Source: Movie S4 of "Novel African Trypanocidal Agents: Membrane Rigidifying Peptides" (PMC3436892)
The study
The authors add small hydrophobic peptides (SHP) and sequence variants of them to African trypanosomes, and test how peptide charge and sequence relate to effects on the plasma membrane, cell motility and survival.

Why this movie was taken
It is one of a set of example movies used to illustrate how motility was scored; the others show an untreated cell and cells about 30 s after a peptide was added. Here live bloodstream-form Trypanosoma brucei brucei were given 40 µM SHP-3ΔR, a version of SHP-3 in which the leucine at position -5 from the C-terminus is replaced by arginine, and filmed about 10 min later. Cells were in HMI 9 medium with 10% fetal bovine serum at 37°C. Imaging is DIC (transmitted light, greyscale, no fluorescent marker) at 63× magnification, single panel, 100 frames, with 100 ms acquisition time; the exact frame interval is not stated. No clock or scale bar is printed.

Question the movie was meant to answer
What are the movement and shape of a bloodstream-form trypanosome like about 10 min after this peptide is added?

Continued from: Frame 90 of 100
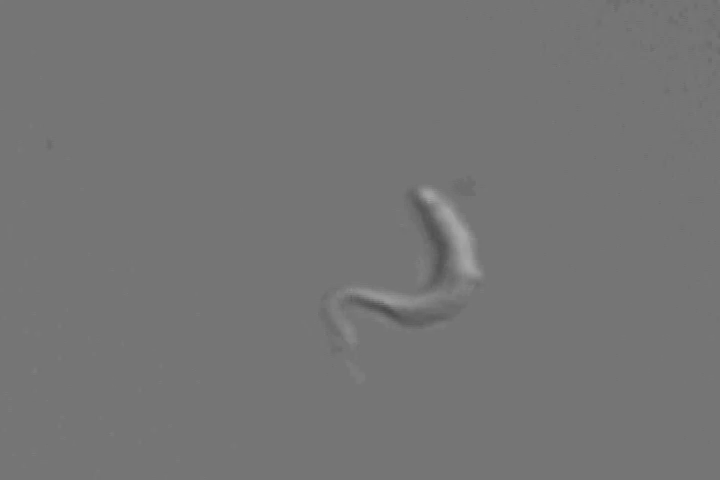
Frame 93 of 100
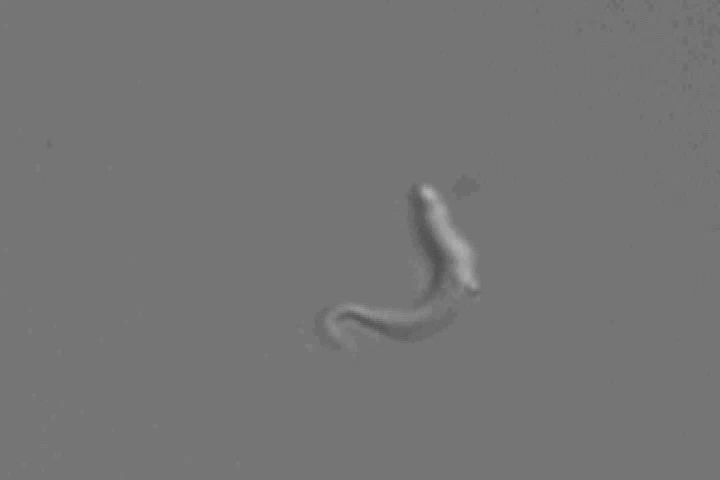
The flagellum keeps bending and probably rolling the trypanosome, and the cell still makes no clear headway. The free flagellum curls from a long trailing stretch into a short, fading hook, most likely as its far end swings back out of focus. The elbow at its base moves sideways together with the thick section, while the posterior tip stays nearly fixed. This fits a cell pivoting or tilting around a held or slow-moving posterior end better than thrust along the body.

The posterior segment changes from a smooth arc to a slightly wavy outline with a shallow waist, so its corset still yields. The bright ridge sharpens and ends in a point that now projects past the belly's margin, as the belly beside it loses contrast. That break undercuts the continuous outline I used at frame 90 to favour one folded body. But the point again shifts farther from the nearly fixed posterior tip, by about a tenth, which suits a fold or the attached flagellum rolling to the edge better than a short new flagellum or a second posterior end; a dividing cell is not excluded. There is no clear swelling.

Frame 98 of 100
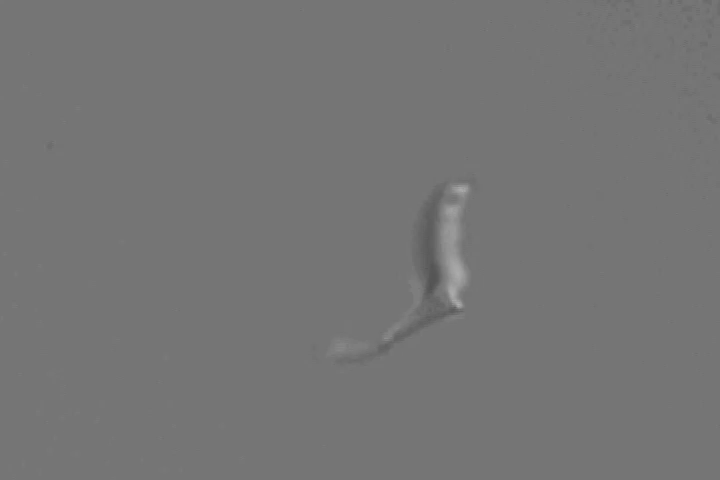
The flagellum runs its bend off toward the tip, and the trypanosome unbends and rolls without clear headway. The elbow at the base of the free flagellum shifts distally step by step as the hook opens and fades, which modestly supports base-to-tip travel, though tilting out of focus contributes. The belly then flattens, and the thick section narrows to a thin, straight wedge. That loss of width is too quick for real thinning and is probably roll or defocus. Finally a small kink appears along the thinned part, with only a blurred image beyond it.

The posterior segment pivots upright and its tip swings outward, so the tip I called nearly fixed at frame 93 is not firmly anchored. A dark spot behind the tip could be the flagellar pocket, a vacuole or tilt.

The wedge's outer margin now meets the bright point directly, making a shared corner of one folded body more likely again, but a second posterior end is still possible. The corset remains pliable, without clear swelling.

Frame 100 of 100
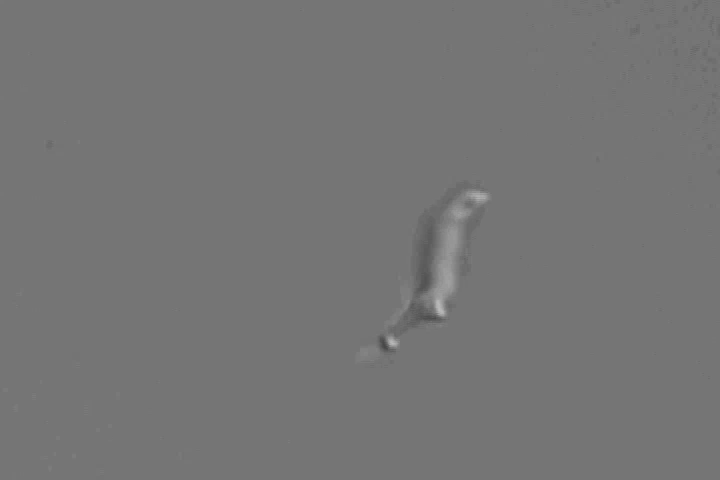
The flagellum is still moving at the end of the movie, but its bend now turns along the viewing axis instead of passing on toward the tip. Within one frame the small kink in the thin part condenses into a compact, high-contrast knot, as in frames 22 and 42, and the blurred flagellum beyond it shortens. The knot stays in place while the thick section's corner swings toward it, so the stretch between them probably foreshortens as the cell tilts and rolls. This adds no support for the base-to-tip travel I suggested at frame 98.

The posterior segment pivots, its tip curving outward as the opposite end moves toward the knot, without net advance. The dark spot behind the tip persists, making a flagellar pocket or vacuole somewhat more likely than tilt alone.

About 10 min after the peptide, this cell is alive, pliable and not clearly swollen. Over the whole movie it has drifted slowly sideways and partly posterior end first rather than swimming forward; one cell cannot show that membrane stiffening is the cause.

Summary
A bloodstream-form trypanosome moves when dynein bends its attached flagellum, and the microtubule corset and membrane carry each bend into the body. Tip-to-base waves at about 18 Hz normally pull the cell flagellum first (PMC3499580). Here, about 10 min after the peptide, the flagellum bends the body throughout, but slowly. Bends move toward the tip in frames 2-14, most clearly in frames 26-34, and again in frames 72-84. In frames 26-33 an elbow travels about a fifth of the body length while the midbody bend stays put, which is hard to get from rolling alone. Similar postures recur after roughly 17-20 frames (22, then 37-39, then 55-58), so there is a loose cycle of beat, roll or both. The free flagellum repeatedly condenses into a knot as it turns along the viewing axis (frames 20-24, 42-46 and 99-100).

Over the whole movie the cell shifts by roughly a quarter to half its length, mostly sideways and partly posterior first. Defocus of the flagellum inflates the larger figure. At 100 ms per frame that takes about 10 s, which is weak, non-forward movement.

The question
The movie answers mostly. This cell is alive and motile, but it bends, rolls and tilts slowly without sustained flagellum-first swimming. The authors' untreated example looks different: its posture changes almost completely between consecutive frames, its body or flagellum is often smeared within a frame, and it moves toward its flagellar end. Their example about 30 s after the same peptide also changes almost completely each frame. The present cell changes little from frame to frame and is rarely smeared. The frame interval is unstated, so exact speeds cannot be compared, but the lack of smear supports a truly slower beat if exposures match.

The body keeps tapered ends with no clear swelling or rupture, and its apparent width is close to that of the untreated example and steady through the movie. Sharp kinks and changing arches show that it stays flexible (frames 1, 55, 84), and the untreated cell also folds sharply. Tilt and edge halos could hide mild swelling. These are single, different cells, so they cannot show how often the peptide does this or whether the membrane is stiffer than normal.

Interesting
1. Bends repeatedly run base to tip, and the cell drifts partly backward. In other work base-to-tip beats drive trypanosomes backward or stall them, and in unconfined culture the two directions alternate (PMC3499580, PMC4752354). The peptide may therefore alter beat control as well as slow it, but untreated cells also reverse. Confidence is moderate for the direction and low for a peptide effect, because roll and fluid flow could contribute. High-speed 3D imaging with a labelled flagellum and tracer beads, with and without peptide, would test it.

2. A bright point appears on the body's outer margin in successive episodes (frames 58-64, 66-84 and 86-100). In the last two it moves away from the posterior tip before vanishing or the movie ending. That suits a fold or the attached flagellum crossing the edge as the body turns; a new flagellum or second posterior end should keep its distance, apart from tilt. Confidence is moderate. Labelling the flagellum, nucleus and kinetoplast DNA would settle it.

3. A dark-centred ring (frames 26-46) and a later dark spot (frames 97-100) lie near the posterior end. They could be a dilated flagellar pocket, implying disturbed endocytosis, or a vacuole, but an end-on view explains the ring well. Confidence is low. Fluorescent dextran or transferrin uptake and electron microscopy would test this.

